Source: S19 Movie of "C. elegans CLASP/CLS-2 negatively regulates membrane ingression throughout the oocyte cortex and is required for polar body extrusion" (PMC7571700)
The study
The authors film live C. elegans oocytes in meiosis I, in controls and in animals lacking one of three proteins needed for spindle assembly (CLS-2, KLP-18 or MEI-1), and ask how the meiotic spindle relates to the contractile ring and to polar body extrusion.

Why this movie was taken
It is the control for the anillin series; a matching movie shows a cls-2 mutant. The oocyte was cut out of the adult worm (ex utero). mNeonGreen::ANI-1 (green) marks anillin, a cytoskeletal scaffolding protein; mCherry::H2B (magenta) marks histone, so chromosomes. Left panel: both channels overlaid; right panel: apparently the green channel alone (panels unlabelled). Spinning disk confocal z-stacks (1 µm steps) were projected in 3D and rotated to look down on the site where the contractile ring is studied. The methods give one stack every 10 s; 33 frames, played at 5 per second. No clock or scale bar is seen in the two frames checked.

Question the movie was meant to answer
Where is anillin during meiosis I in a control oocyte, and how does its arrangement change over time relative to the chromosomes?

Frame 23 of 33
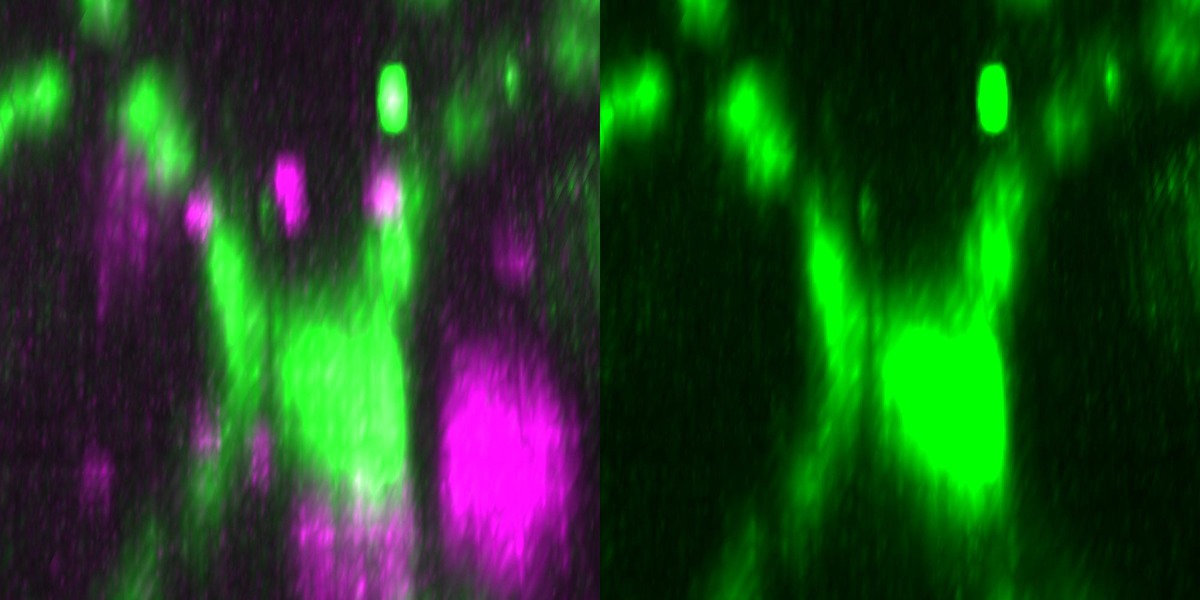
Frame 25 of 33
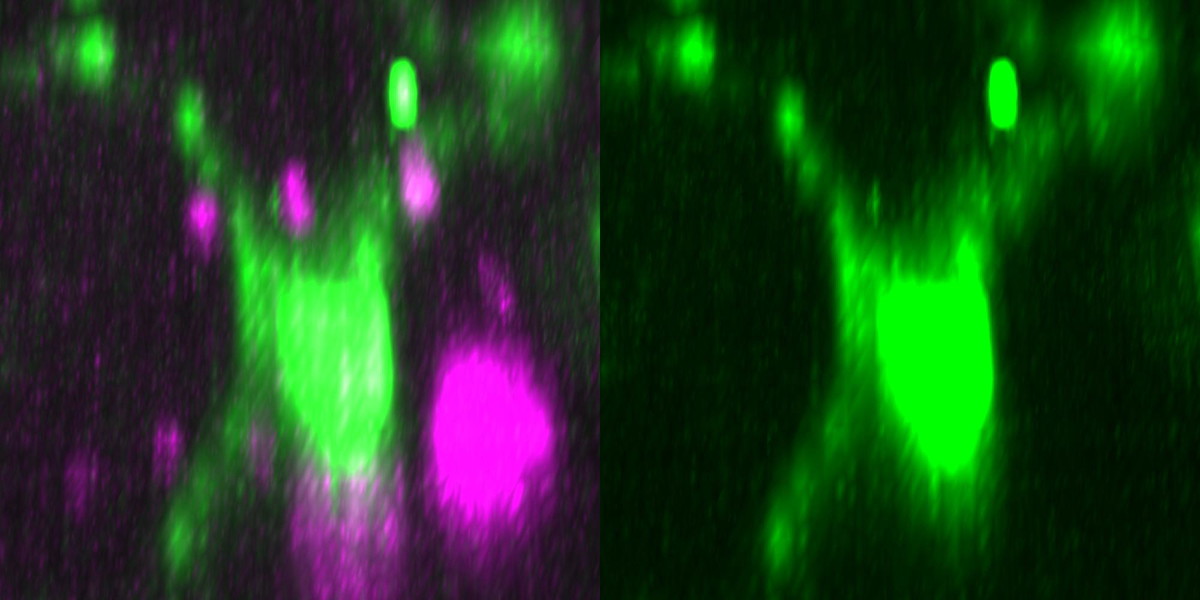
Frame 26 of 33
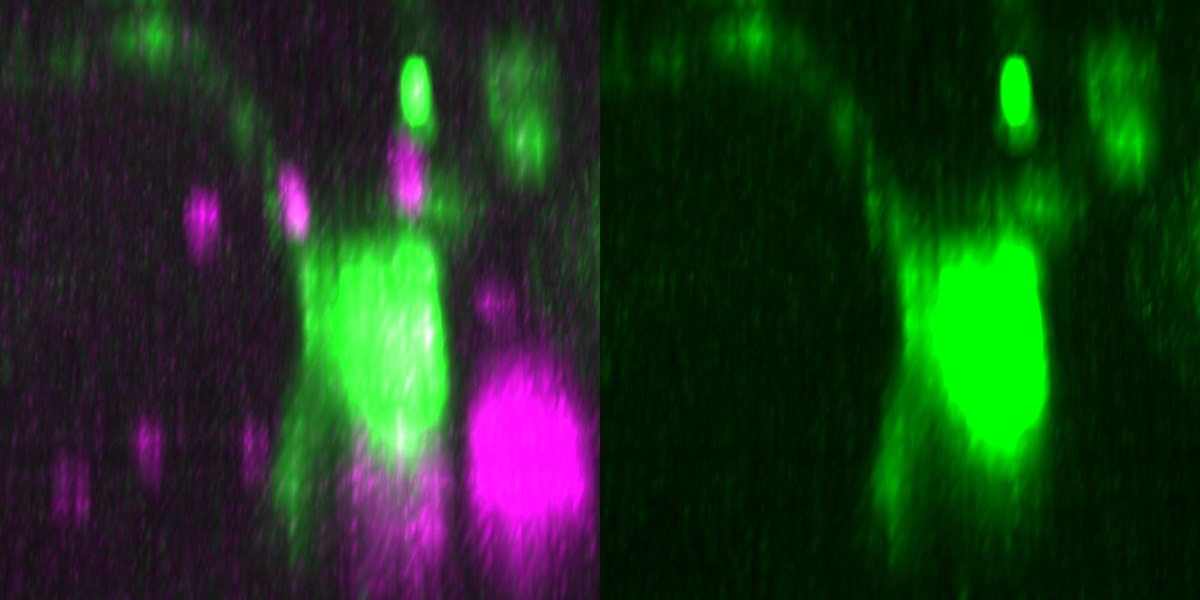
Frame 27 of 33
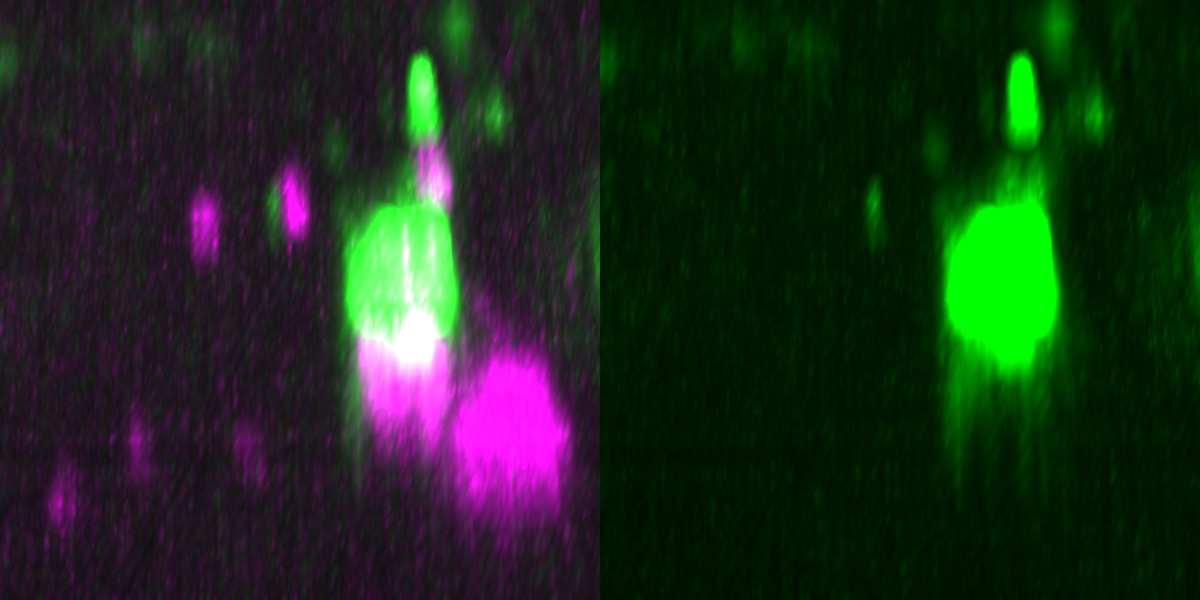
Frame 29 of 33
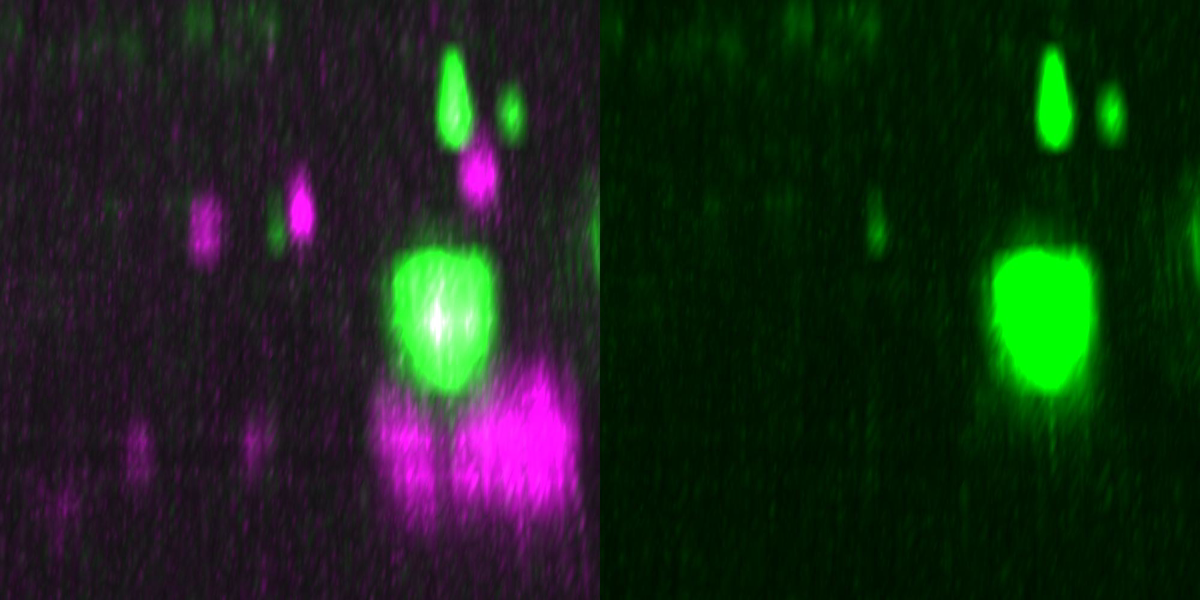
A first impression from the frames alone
Strands vanish within about one frame as the anillin core shortens, rounds and jumps: release or recoil?. Seen: in frame 26 strands still lead from the anillin core; by frame 27 nearly all are gone. In the same step the core loses its tapered lower tail, and through frame 28 it shifts away from the H2B set at that end. The exposed H2B set moves the same way but less, and by frame 29 the site has moved back. The static H2B spot on the far side and the bright anillin body barely move, so this is not simple field drift. Known: anillin links the cortex to the contractile ring, and ring tethers can carry tension. Inference: loss of mechanical attachment (strand release, furrow regression around a sealed neck, or abscission-like separation) would let the core snap into a compact shape. Plain RhoA decline should fade strands more gradually; they do dim from frame 24, so a slow decline ending in a sudden release is possible. A roll that carries cortex out of the projected volume is the main alternative.

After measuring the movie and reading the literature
Anillin strands fade as cortical contraction ends
Late in the first egg-cell division, anillin strands around one division site faded over about half a minute, which fits the already reported end of contraction across the cell surface; a mechanical snap was not shown.

The test that the release idea most needs came out against it. If losing strands frees the midbody, the site should move most when strands are lost fastest. Across four rotated movies, frame-by-frame movement and strand loss are uncorrelated in all four, although each has few frames. A direct test would need raw stacks, faster imaging or cutting, and cannot be run here.

What is seen in this one oocyte: anillin strands around the closed ring fade from frame 24 to 29. About 46% of the signal is lost before frame 26 and 41% in the single step to frame 27. The core shortens steadily over the same frames. The site then shifts and returns while distant histone spots stay put. The chromosomes share that shift: by frame 28 the core's top has moved 47 pixels and the outer chromosome set 55, while the core's lower end has pulled in by 123. So the core did not simply leap from the chromosomes.

The strand loss is ordinary. All three other rotated controls lose strand signal and keep a compact core. Cortical anillin falls by the end of meiosis I in all nine control oocytes of S15 Fig and in all nine cls-2 oocytes of S18 Fig by eye, although those mutants never complete extrusion. That argues strongly against abscission as the cause. The authors plot the fall in S19 Fig and state that patches dissipate as global furrowing ends. My own measure agreed in two of three oocytes in S25 and only weakly in the third.

The shift is less certain. In the membrane control S3, a lateral furrow flattens and then the buried division site moves outward; still images of most of 14 control oocytes look similar. S12 also shows a large excursion near strand loss. But S21 loses strands with little movement, and S11 moves mostly before its main loss. I therefore hold furrow flattening as the likeliest single cause of the shift at about even odds, with rolling of the site as a real contributor: the movement lies along the smeared axis and part of the volume is clipped. This movie has no membrane marker, so the mechanism is untested.

The nearest outside paper opened, PMC10569601, describes the ring as part of a larger contractile network whose myosin dissipates in anaphase B. What remains new is the tempo, shortening and shift in a single oocyte.

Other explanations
1. Roll of the site out of the projected volume, as main cause of strand loss: about 12%. For: clipping in frames 20-25; sideways core motion x 332 to 444 over 25-29. Against: loss on all sides, no return in 28-33, and true loss in whole-oocyte views. Untested in raw slices. As a contributor to the jump it is quite possible (about 30%).
2. Release of tensed strands with recoil: about 6%. For: steepest loss coincides with the shift in 1 of 1 event here and in S12. Against: no step-loss correlation in 4 of 4; dimming and shortening start earlier; chromosomes share the motion; no retracting stubs seen. 10 s sampling cannot exclude it.
3. Abscission: about 1%. Against: cls-2 oocytes that fail extrusion also lose cortical anillin (9 of 9 by eye); core stays beside the chromosomes to frame 33.
4. Display, bleaching, drift or repeated frames: about 1%. Far spots stay in place at 26-28 and the bright body persists. Saturation does limit core measurements.

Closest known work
PMC7571700 (source, opened): same network dissipation, plotted. PMC10569601 (opened, passages): the ring remains part of a larger contractile network; NMY-2 foci dissipate in anaphase B in controls and mutants. This is the nearest outside paper. What is left as new: only the frame-by-frame tempo and the core shortening/shift in one anillin oocyte. Seen as abstracts only: PMC10709429, PMC6424563, PMC7760350; none describes this event in its abstract.

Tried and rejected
Coupling of strand loss and site motion: tested in 4 movies, not found. One-frame vanishing: rejected. Core moving independently of chromosomes: mostly rejected. Field drift at 26-28 and repeated frames: rejected. Core fluorescence over time: unusable (saturated). S11 background registration: reliable in few regions (correlation 0.44-0.68 in one corner, near zero shift for 34-37; others failed). H2B sets merge in 27-31, and the frame 32 edge is unreliable. S25 oocyte 3 fell only weakly (about 18 to 14%). Rounding was not compared numerically in S11/S12 because core and strands merge. Absence or presence in cls-2 movies not tested; only S18 and S19 Figs seen.

